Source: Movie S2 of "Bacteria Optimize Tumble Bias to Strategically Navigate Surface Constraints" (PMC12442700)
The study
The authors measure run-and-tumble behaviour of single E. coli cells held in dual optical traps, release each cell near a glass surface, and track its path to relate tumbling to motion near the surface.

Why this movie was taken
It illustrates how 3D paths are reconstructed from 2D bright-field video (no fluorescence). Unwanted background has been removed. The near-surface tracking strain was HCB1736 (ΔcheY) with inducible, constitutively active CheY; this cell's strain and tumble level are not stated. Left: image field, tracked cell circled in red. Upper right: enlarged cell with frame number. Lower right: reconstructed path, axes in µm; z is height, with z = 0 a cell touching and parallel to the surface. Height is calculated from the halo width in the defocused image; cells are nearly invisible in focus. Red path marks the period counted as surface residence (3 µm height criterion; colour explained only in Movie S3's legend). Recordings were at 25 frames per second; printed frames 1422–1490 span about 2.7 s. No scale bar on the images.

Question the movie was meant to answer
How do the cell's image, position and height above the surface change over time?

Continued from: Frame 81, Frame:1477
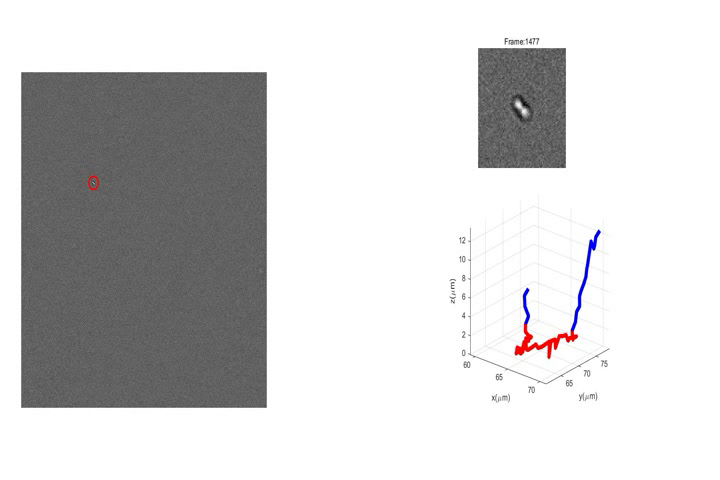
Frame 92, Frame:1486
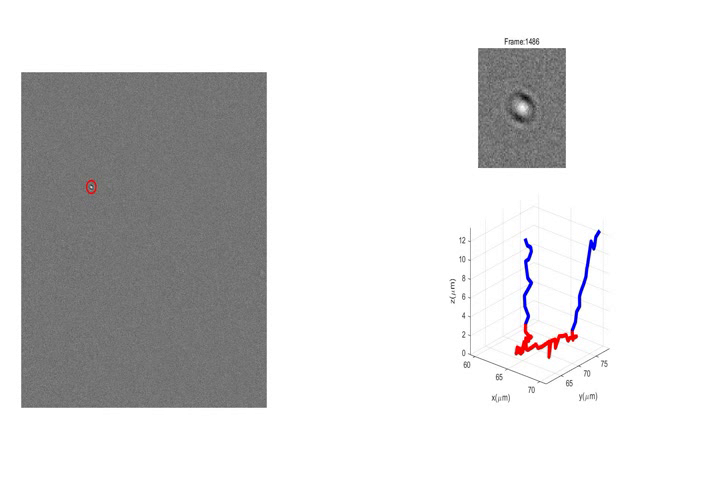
The cell is in an established run away from the glass: over these 360 ms it climbs roughly 4.3 µm, about 12 µm/s, and moves about 3 µm sideways on much the same heading, with no sharp turn. It now sits near 10 µm, about half a second after leaving the surface layer. Its total speed, near 15 µm/s, is well below that of the dive. The broader halo and faint outer ring at 1486, compared with 1477, fit a cell moving farther out of focus, so the climb is not just tilt error, though individual steps are uneven.

The body still alternates between compact, leaning and oppositely leaning poses, while the path weaves about half a micrometre to a micrometre from side to side. A slightly off-axis bundle would drive the body along such a helix, as in other swimming E. coli. The apparent period, about 0.2 s, may be aliased by the frame rate.

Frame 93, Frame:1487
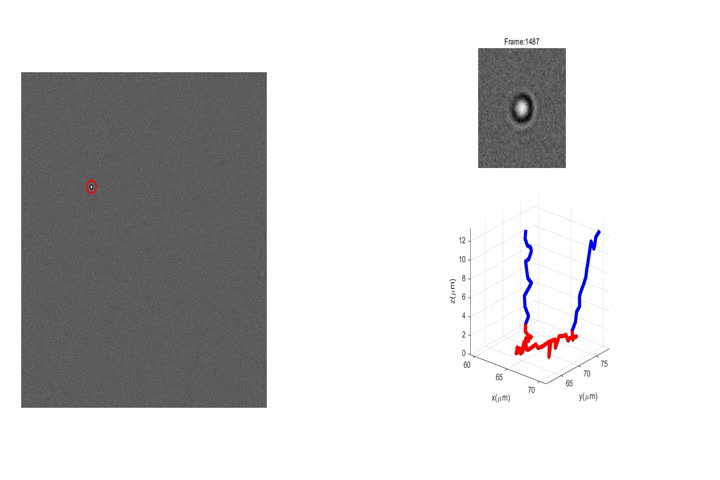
The cell keeps swimming away from the glass, gaining about 1 µm in this 40 ms with almost no sideways shift. That single step exceeds the 12 µm/s average, but it is within what height scatter allows, so it supports continued thrust from a bundled set of flagella rather than a real speed-up. The cell is now near 11 µm, a little below the height where its tracked descent began, and no sharp turn suggests a tumble.

The body has gone from a slanted pose, with dark caps on two opposite sides, to a compact upright oval with a bright centre inside a nearly complete dark ring. A rod brought closer to end-on would look more symmetrical like this. The change fits another phase of the wobble seen throughout the ascent, although the changing tilt may also affect the halo-based height.

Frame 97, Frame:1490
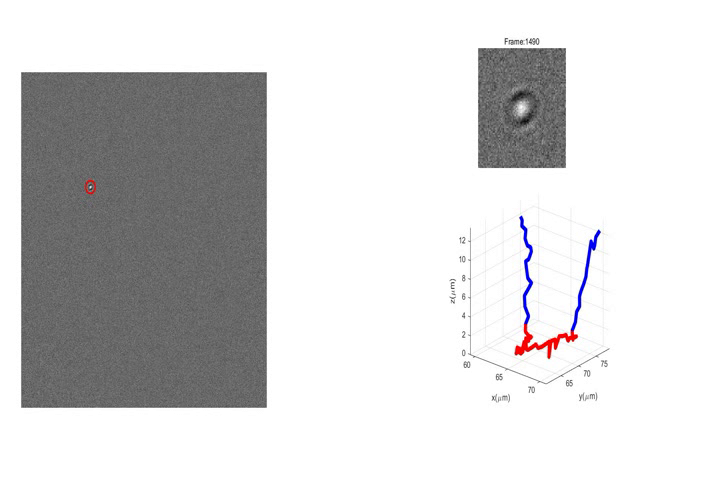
The cell ends the movie still running away from the glass, probably pushed by the same bundle. It gains roughly another 1.2 µm in 120 ms to reach about 12.4 µm, averaging 10 µm/s, slightly slower than the earlier climb, and moves nearly 1 µm sideways. The first step carries most of the sideways shift, so the off-axis weave or height error could explain the slowing; no sharp turn suggests a tumble.

The body changes pose every frame. It is compact and ringed at 1487 and 1489, but weaker and less symmetrical at 1488 and 1490, leaning at 1490. This fits continued wobble, but its rate cannot be read here: E. coli bodies turn at about 23 ± 8 Hz (PMC12173490), and 25 frames per second cannot follow anything above 12.5 Hz.

Overall, the cell dived, spent about 1.9 s near the glass in one long run, a sharp turn and a second, slower run, and then left while keeping roughly the same sideways heading. One track cannot show what triggered the escape.

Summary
The cell swims by rotating its flagella; bundled filaments push it, and tumbles reorient it. Neither the filaments nor motor direction is visible here. When tracking starts (1410, 0 s) the cell is already diving from about 12.5 µm, falling at about 20 µm/s while moving sideways at 9–10 µm/s. It enters the 3 µm surface layer at about 1425 (0.6 s). The descent stops there but the sideways motion does not: it swims about 11 µm along the glass at 12 µm/s, with its body wobbling. At 1448 (1.5 s) it turns abruptly by about 140°, probably by tumbling, and is almost still from 1455 to 1459. It then runs along the new heading, first at 11 µm/s and then more slowly, and leaves the layer at 1473 (2.5 s), after about 1.9 s. It is still climbing, near 12.4 µm, at 1490 (3.2 s).

The plot's oblique view hides part of the sideways motion, so these values combine the cell's position in the image field with the plotted height.

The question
The movie answers this well for the overall course: descent (1410–1425), near-surface residence at roughly 1–3 µm (1425–1472), escape (1473–1490). The cell's image changes with both height and tilt. It is bright-centred with a dark ring high up, nearly invisible at 1422 and 1474, and dark-centred with a bright surround near the glass (1432, 1456). Contrast reverses at about 3–4.5 µm in both the dive and the climb, so focus lies there.

Height is less secure over single steps. It scatters by about 0.3 µm, and a pose change coincided with the dip at 1437–1438. It is also weakest near focus, just above the 3 µm criterion that defines leaving. Contact with the glass is never resolved. Stage drift is not reported as corrected here: a second object at the field edge moves steadily at about 13 µm/s, either another swimmer or drift, so sideways speeds carry that caveat.

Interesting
1. The cell probably escaped on a continuing run. Its sideways heading turned by about 140° at 1448, then stayed similar, within about 20°, from 1459 through the climb. In other work a solid surface suppresses E. coli tumbling and confines reorientation to the surface-parallel layer (PMC5082759), so pitching up during a run may be a separate way out. Confidence is moderate; label the flagella and image many escapes at high speed.

2. The body changes pose nearly every frame in the dive, at the wall and in the climb. An off-axis bundle could cause this, and wobble might affect how long cells stay at the wall. Wobble is likely, but its rate cannot be read at 25 frames per second, because E. coli bodies turn at about 23 Hz (PMC12173490). Record above 200 frames per second and compare wobble with residence time.

3. The cell landed without stopping. Its downward speed went from about 20 µm/s to nearly zero within a frame or two, while its sideways motion carried on along the same heading, so total speed roughly halved. The wall may cancel the perpendicular thrust while a still-tilted body pushes partly into it. Confidence is moderate for the landing and low for the cause; compare landing angle with speed afterward in smooth-swimming ΔcheY cells, using holographic tracking to separate tilt from height.

